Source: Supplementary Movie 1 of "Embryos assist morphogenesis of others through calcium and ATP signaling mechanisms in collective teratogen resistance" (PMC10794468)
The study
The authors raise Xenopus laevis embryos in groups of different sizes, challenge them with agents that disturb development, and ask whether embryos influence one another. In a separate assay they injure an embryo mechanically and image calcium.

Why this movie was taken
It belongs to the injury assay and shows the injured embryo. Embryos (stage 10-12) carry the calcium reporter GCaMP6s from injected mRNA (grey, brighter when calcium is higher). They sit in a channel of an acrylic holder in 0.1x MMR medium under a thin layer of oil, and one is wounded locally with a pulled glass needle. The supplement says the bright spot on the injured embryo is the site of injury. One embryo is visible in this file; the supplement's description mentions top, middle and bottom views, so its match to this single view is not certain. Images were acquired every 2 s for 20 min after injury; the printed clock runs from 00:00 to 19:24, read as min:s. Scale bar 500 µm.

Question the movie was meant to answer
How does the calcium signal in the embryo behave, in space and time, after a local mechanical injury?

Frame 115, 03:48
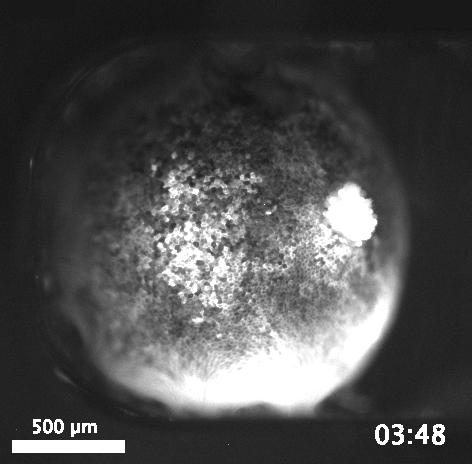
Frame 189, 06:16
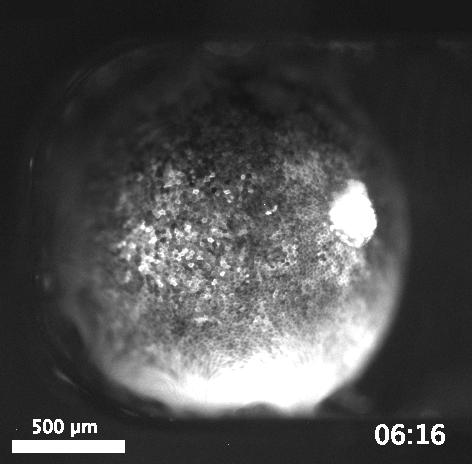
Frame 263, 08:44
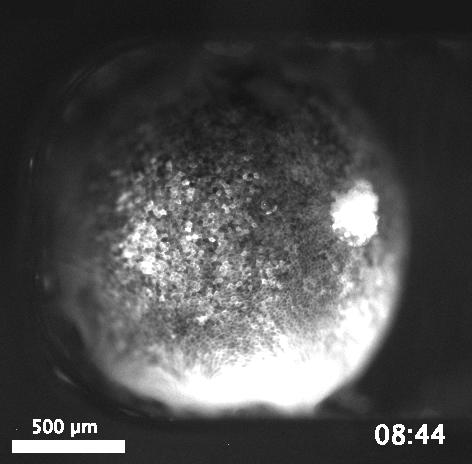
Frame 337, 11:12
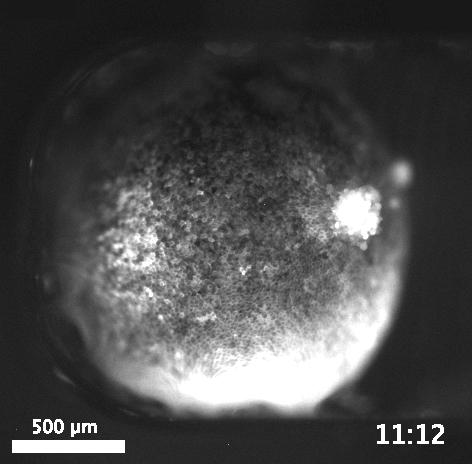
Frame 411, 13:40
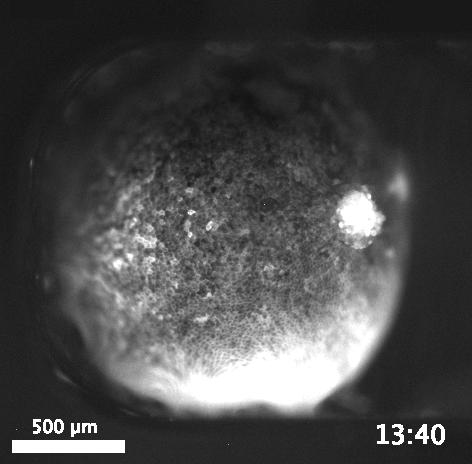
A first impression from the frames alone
The repeated pulses may be one wave circulating around the wound, not independent firings. The second rise starts at the lower inner rim (03:20) and appears above the wound about 44 s later. The third starts at the lower inner rim (05:00) and lights cells above the wound about 48 s later, then the upper and outer rim by 06:16. The fourth begins at the upper inner rim at 06:28. Repeated sideways travel with a return after roughly 90 to 100 s is what a wave pinned to a non-conducting hole would give. A perimeter near 0.9 mm (from a core about 300 µm across) at roughly 10 µm/s gives a similar circuit time. The seventh rise again runs sideways from lower to upper rim. Re-entry around an obstacle is established in excitable media; its presence here is inference. The fifth rise has two foci, and the change of starting site argues partly for a pacemaker.

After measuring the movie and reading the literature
Wound calcium pulses start from shifting rim spots
In one pricked frog embryo, the skin beside the wound lit up with calcium again at least five times in about ten minutes, usually from a different spot on the wound edge and in no fixed direction, which argues against one wave running round and round the wound.

When the surface of a frog gastrula is pricked, calcium rises in the damaged cells and a wave runs outward through the epithelium. In this embryo the epithelium beside the wound then lights up again, five clear times in about ten minutes. The first reader proposed that the repeats are one wave trapped on the wound edge.

The repeats are real. Many starting places and lags also hold: rise 2 runs from the lower inner to the upper rim in 40-50 s, rise 3 in about 30 s, rise 4 begins at the upper inner rim near 06:28, and rise 5 has two foci. The stated interval and perimeter do not: peaks at the lower rim are 98-142 s apart, and the core perimeter is nearer 0.7 mm.

A circling wave must keep one sense and always be somewhere on the rim. Rise 2 crosses the upper left rim clockwise and rise 5 the other way. Before rise 5 no new front appears on the visible rim for 60-74 s, whereas a simulated circling wave is hidden for 22-30 s; the other gaps, 22-38 s, do not discriminate. At the lower outer rim no peak occurs between 270 and 400 s, where most injected 20% pulses are recovered. A model with one rim focus beats a rotating front in three of five pulses; rises 4 and 6 are undecided, and the test has little power for rise 6. Best foci lie at 225, 255, 130, 115 and 155 degrees.

I therefore favour repeated firing from shifting rim sites, in this one embryo. Some evidence is awkward. Rises 4-6 share a counter-clockwise bias, rise 4 has early activity at the lower outer rim before its upper focus, and the upper rim peaks twice within about 50 s between rises 3 and 4. A brief echo or partial circuit remains possible; the outer rim is too foreshortened to exclude it.

The cause is untested. Gastrula calcium waves are known to annihilate and to respond weakly to a second wound about 120 s after the first, so refiring after recovery is plausible. Wound-centred calcium oscillations are known in butterfly wing and cultured corneal cells. The source paper reports one outward wave; Figs 8 and 9 and Supplementary Fig. 7 do not show the rim. Movie 2 is the same embryo; Movie 3's injured embryo re-lights once, without visible circling. A wound facing the objective, in several embryos, would settle the matter.

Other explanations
1. One wave circling the wound throughout (about 6%). For: rises 2 and 3 both go lower to upper; rises 4 and 6 fit a rotating front about as well as a focus; counter-clockwise bias in rises 4-6. Against: opposite senses in rises 2 and 5, two foci in rise 5, a 60-74 s quiet gap before rise 5. Between 270 and 400 s no peak is found at any of 7 angles over 290-350°, where injected pulses of 0.2 amplitude are recovered in 10-14 of 14 placements (0.1: 3-14 of 14). An earlier chord test there was weak because a decaying baseline hides bumps.
2. A brief local echo or partial circuit, chiefly between rises 3 and 4 (about 10%). For: the upper rim peaks twice within about 46-56 s; rise 4 has early activity at 270-280°. Against: 70° rises at 370 s and 270° at 374 s, far too close for travel round the outer rim at 6-10 µm/s; separate foci explain it.
3. Drift, focus or display artefact (about 2%). Against: pulses are regional and travel.

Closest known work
Nearest for the tissue: PMC10918254 (opened), Xenopus gastrulae: laser wounds trigger undamped calcium waves that annihilate on collision and have a latent period. In the passages read, waves follow experimental wounds; no repeated firing from one rim.
Nearest for the behaviour: PMC11856899 (opened), butterfly pupal wing: calcium spikes at about 1 min then oscillations at 5-7 min near a puncture, with waves expanding from the hole and phase lags between sites. Differs in species and timing.
PMC6409003 (opened), bovine corneal endothelium: single-cell calcium oscillations during the wound wave, tied to ATP.
PMC5317010 (opened), Drosophila discs: oscillatory waves with randomly placed origins, no wound.
PMC12516192 (opened), Xenopus ATP/P2Y2 contractility; no rim calcium pulses in passages read.
PMC4980486 (search result only): slow injury-induced calcium waves in wing discs.
Left as new: only that repeats in one Xenopus gastrula start at different rim sites.

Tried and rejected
Global directional power: not decisive, since off-centre foci also give a strong index. Chord test on the lower outer arc: weak on a decaying baseline, replaced by peak detection with injected pulses. Plain RMSE comparison: over-read at first as 4 of 4; with bootstrap, rise 3 and synthetic controls it is 3 of 5 decided. Rise 4 as a clean two-way spread meeting on the far side: withdrawn, because 270-280° rises first. First core segmentation merged with background and was replaced. Movie 2 as replicate: same embryo. Late 0-60° signals as rim pulses: moving blobs.

